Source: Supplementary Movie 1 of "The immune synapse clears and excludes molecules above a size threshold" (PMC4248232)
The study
The authors use fluorescent dextrans of known size to ask whether extracellular molecules can get into the immune synapse, the contact a natural killer (NK) cell makes with another cell or with an activating surface.

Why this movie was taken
To follow dextran at the contact from early on. Primary human NK cells were plated on a slide coated with MICA-Fc and ICAM1-Fc, proteins that stimulate NK cells and stand in for a target cell. The medium held two dextrans, Texas Red-labelled 4 nm and fluorescein-labelled 32 nm; this movie shows only the 4 nm one. The cell itself is not labelled: the grey signal is dextran in the medium, imaged live by TIRF, which lights only a thin layer next to the slide. A look-up table colours pixels below 32 a.u. blue and above 223 a.u. red (8-bit scale). Single panel, 15 frames, one every 20 s, about 5 min; no clock is printed. Scale bar 10 µm.

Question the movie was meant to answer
How does the 4 nm dextran signal at the cell-slide interface behave over time while the NK cell is in contact with the activating slide?

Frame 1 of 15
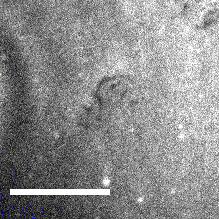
The system is a primary human NK cell beginning to form an immune synapse on a slide that imitates a target. In other work, the NK cell's NKG2D binds MICA and its integrin LFA-1 binds ICAM1. Together they drive adhesion and actin-based spreading, and the membrane is drawn close to the opposing surface before perforin and granzymes are released into the narrow cleft. The experiment asks whether that cleft stays open to the surrounding medium. The 4 nm dextran is small enough to test access for protein-sized molecules, and because the cell is unlabelled, it appears only where it displaces dextran from the thin layer beside the slide.

At this moment the cell has probably only just touched down. Dextran is reduced along a broken arc about 3 µm across, with a small spot inside it and fainter patches beside it, so a few parts of the membrane seem pressed close to the slide. Within the arc, dextran is nearly as bright as in the nearby medium, so fluid still fills the space under the membrane there. Dimming means less dextran-filled volume, which could reflect a thinner gap as well as true exclusion. The broad shading across the field is probably uneven illumination, so the contact must be judged against its immediate surroundings.

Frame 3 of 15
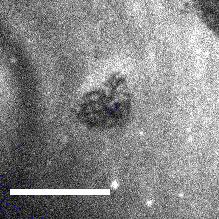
The NK cell has moved from tentative touching to firm spreading, and the change came abruptly. After 20 s the first arc was gone and only scattered patches of reduced dextran remained, so the early adhesions were short-lived. In the next 20 s the patches gave way to a nearly continuous, lobed footprint about 5–6 µm across. This fits brief probing followed by commitment: NKG2D and LFA-1 engagement probably passed a signalling threshold and set off actin-driven spreading, though neither receptors nor actin are visible here.

Beneath the cell, dextran is now clearly reduced, and in a small inner area falls below the low threshold. Brighter grains and a notch between the lobes suggest that fluid pockets remain where the membrane is less closely applied. The dimming shows that the cell has displaced medium, but a thin cleft still open to 4 nm dextran could also look this dark. The brighter medium that has appeared along one margin is probably light scattered by the cell rather than displaced dextran piling up, since it becomes strongest beside a different margin in the paired 32 nm recording of this cell.

At the field's edge, a similar, larger dark area is probably a second cell spreading.

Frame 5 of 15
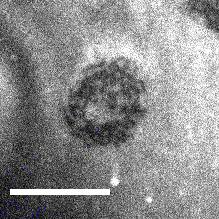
The NK cell is spreading outward in all directions and organising its contact into a tight margin around a looser centre. The lobes and notch of the earlier footprint merged within 20 s, and by now the contact is rounded and about 8–9 µm across. Its edge advanced at roughly 2 µm/min, a pace that fits actin polymerisation pushing a lamellipodium while LFA-1 grips ICAM1, though neither is visible here.

Dextran is now lowest in a peripheral band, broadest and darkest along one side, whereas the interior is patchy and brighter. Part of the membrane that lay close to the slide at frame 3 has probably lifted, since dextran has returned there, so close apposition is still reversible. In other immune synapses, integrin adhesion and actin form a peripheral ring, which could explain this pattern. The returning dextran probably flowed in from outside or from neighbouring pockets, so the margin need not be a seal against 4 nm molecules.

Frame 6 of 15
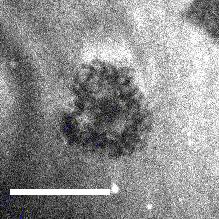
The NK cell is now remodelling the inside of its contact as much as enlarging it. Near the centre, where dextran had partly returned by frame 5, a patch about 2 µm across has darkened again, so the membrane there has probably been drawn back toward the slide. The simple ring of close contact is giving way to a patchwork, in which brighter pockets still hold fluid and at least one persists from frame 5.

The margin advances unevenly: it pushes out a lobe on one side, where dextran falls below the low threshold in places, while the edge beside that lobe draws in slightly, leaving a notch. On the flank opposite the lobe the edge also withdraws, by about 0.7 µm once slide drift is allowed for, and elsewhere it mostly gains less than 0.8 µm. The contact still grows, but by less than half as much as in the previous 20 s, so spreading may be slowing. Local actin protrusion and retraction could produce this pattern. Central dimming need not mean sealing, since a thinner cleft holds less dextran even if 4 nm molecules still enter freely.

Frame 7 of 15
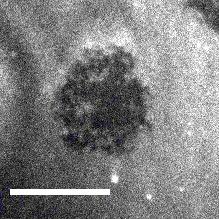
The NK cell is consolidating its contact, bringing the membrane close to the slide across most of the centre as well as the rim. The dark central patch of frame 6 has widened and merged with its surroundings, and a neighbouring fluid pocket has dimmed, so the patchwork is becoming more uniform: the area of strong, continuous dimming has about tripled in 20 s. The margin notch has also filled, advancing about 1.5 µm after slide drift is allowed for, so that retraction was brief. The cell meanwhile keeps extending: the flank beyond the lobe moves out by about 1 µm, most of the remaining edge gains a little, and the footprint grows by nearly a quarter with almost no ground lost. Local actin protrusion and new LFA-1–ICAM1 bonds could do this.

At least two brighter pockets persist, so apposition remains incomplete. Dextran lost from the interior probably drained along the cleft as the membrane descended, implying escape routes. Bleaching of trapped dextran could also contribute, so dimming still does not show whether 4 nm molecules can enter.

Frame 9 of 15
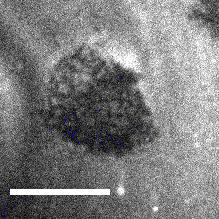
The NK cell has lost its rounded symmetry and is now shifting its contact, protruding on one side while pulling in on others. Measured against slide drift, one flank advanced roughly 2 µm, mostly in the last 20 s. The opposite margin withdrew about 1 µm, and a lobe that reached out beside it had largely gone 20 s later. The footprint is now angular and about 12 µm at its widest. Polarised actin protrusion paired with contraction and loss of adhesion elsewhere probably drives this. In other work, NK cells spread asymmetrically when LFA-1 alone is engaged but symmetrically when NKG2D is engaged too (PMC2707003), so integrin-driven motility may be showing through here, though the receptors are not visible.

Over the newly covered ground dextran is only patchily reduced, so the membrane probably spreads first and settles closer to the slide later. The lowest dextran lies near the withdrawing margin, although dimmer illumination there exaggerates it. Part of the centre has become mottled again, with a slight return of dextran, so the consolidation I described at frame 7 has been partly undone.

Dextran is bright again where the edge withdrew, showing that medium refills vacated space within 40 s; access beneath the attached membrane remains untested.

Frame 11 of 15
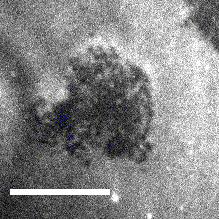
The NK cell is still moving its margins, gaining ground on some flanks and giving it up on another, while its centre settles closer to the slide again. Allowing for slide drift, it first pushed a lobe about 2 µm over bright medium, then in the last 20 s advanced the adjoining flank by about 1.5 µm. Meanwhile the flank with patchy dextran at frame 9 withdrew about 2 µm, and bright medium filled the notch left behind, so loosely apposed membrane may be poorly anchored. Gains exceeded losses, so the contact has grown by at least a tenth since frame 9. Local actin protrusion and adhesion turnover probably drive this exchange.

The advancing edge forms a narrow rim of low dextran with brighter pockets behind it. This refines my frame 9 reading: the leading edge presses down promptly, and the membrane behind settles later. The pocket behind the first lobe partly dimmed within 20 s, so its dextran probably drained out, though bleaching could contribute. At the very centre, dextran has dropped from about 52% to 44% of the level in open medium, more than reversing the rebound at frame 9. The contact's far margin has broken into lobes with dextran between them, so despite the dark rim the edge shows no sign of being a stable seal.

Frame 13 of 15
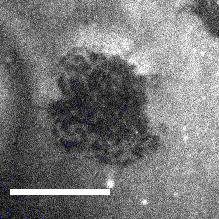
The NK cell keeps trading contact area, and its newest extensions prove the least durable. Allowing for slide drift, in the first 20 s it pushed one flank about 2 µm over bright medium as a lacy sheet, with dextran-filled pockets enclosed by thin darker strands; 20 s later most of that sheet had gone. Of all the ground newly covered in the first 20 s, about half was given up in the next 20 s, against roughly a tenth of the older contact. This strengthens the idea that loosely apposed membrane is poorly anchored. Probably actin drove the sheet outward before enough LFA-1–ICAM1 bonds formed to hold it.

Another margin withdrew early, by 1 to nearly 3 µm along its length, and the far lobe shortened at the same time, then changed little. In the last 20 s the cell filled a notch with a roughly 2 µm advance, again a thin rim with brighter pockets behind, and spread on another side, so gains and losses nearly cancelled.

The centre meanwhile stayed low in dextran and is now fairly even, so core apposition outlasts the shifting edge. Dextran returned wherever membrane withdrew, but whether 4 nm molecules can enter beneath the steadier core remains unresolved.

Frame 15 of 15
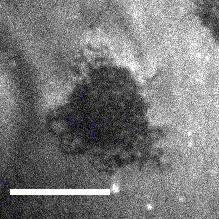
The NK cell is consolidating a compact core while its margins loosen around it. On one flank, membrane that had spread over patchy dextran first loosened into streaks with medium between them, then thinned further, and the edge of strong dimming moved in by up to about 2 µm after drift correction. Strands left in the bright medium are probably ruffles or retraction fibres that still touch the slide, since in the paired 32 nm recording of this cell they reach almost as far out as before. Another lobe pushed out about 1 µm as a lacy sheet, then thinned into strands within 20 s. Actin protrusion outrunning LFA-1 adhesion would again explain this. A smaller extension keeps a fluid pocket behind its thin rim. The clearly dimmed footprint shrank only slightly and the outline traced by 32 nm dextran did not, so this is loosening at the edge more than contraction of the whole contact.

The core, about 8 µm across, is now about as even as it has been. Dextran at its centre fell over the first two minutes, rebounded slightly, and since frame 11 has held steady at about 43–44% of the level in open medium. Most of the core stays above the low threshold, whereas the 32 nm dextran in the same core is below it almost everywhere. The cleft therefore probably still admits or holds 4 nm molecules where larger ones are displaced, although background light may differ between channels. Recovery after bleaching would show whether the small dextran exchanges with the medium.

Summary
An NK cell spreads over an activating surface and draws its membrane close to it, thinning the fluid layer beneath. NKG2D, LFA-1 and actin probably drive this, but none is visible; the dextran reports displaced medium. At 0 s the cell made a tentative arc of contact about 3 µm across, with medium still bright inside. That arc was gone at 20 s, leaving scattered patches. By 40 s the cell had a lobed footprint, and by 80 s a rounded contact 8–9 µm across, lowest in dextran at its rim and patchy within. Central membrane then settled while the edge kept extending, so dextran was low across most of the contact by 120 s.

From 160 to 240 s the contact was asymmetric, pushing out on some flanks and withdrawing on others. The interior was partly mottled again at 160 s but had darkened once more by 200 s. Medium returned wherever membrane withdrew. The contact grew until about 200 s; afterwards gains and losses nearly cancelled. By 280 s several margins had loosened into strands around an even core about 8 µm across.

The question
Answered for this cell as a time course; the mechanism is only partly answered. The 4 nm dextran signal at the centre of the contact fell from near the open-medium level to about 48% of it by 120 s, patchily and with local rebounds, rose to about 52% at 140–160 s, then held at about 43–44% from 200 to 280 s. It did not vanish: only about 1% of the core lay below 32 a.u. at the end. The threshold alone cannot show exclusion, because open medium in the dimmest corner also falls below it in places (frame 1).

The paired 32 nm movie shows the same cell at the same times. There the core kept clearing, and by 280 s about 97% of it lay below the threshold. So the residual 4 nm signal is probably small dextran left in, or entering, a cleft from which larger dextran has been displaced. Different background light or imaging depth in the two channels could contribute, and neither movie shows whether the dextran exchanges with the medium or is trapped.

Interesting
1. The cell abandoned its first arc before spreading firmly (0–40 s). This may be probing before a signalling threshold is reached. Low to moderate confidence, from one cell; image calcium and LifeAct together over many landings, with MICA or ICAM1 omitted in turn.

2. Late extensions were short-lived while the core persisted: about half of the ground gained by 220 s was lost 20 s later, against roughly a tenth of older contact, whereas ground gained in the first 100 s was mostly kept. Close apposition may mark where adhesion holds. Moderate confidence in the pattern, low in the cause; image an LFA-1 reporter with membrane height (interference reflection), and perturb LFA-1 or Arp2/3.

3. Fluid pockets lay behind advancing rims and within the contact, some dimming later (80–200 s, and near the edge at 280 s). They could be temporary reservoirs that drain through the cleft or routes for molecules to enter. Confident that they exist, unsure of their role; bleach individual pockets and measure recovery with 4 and 32 nm dextran, then label lytic granules to see whether secretion favours pockets or tight regions.

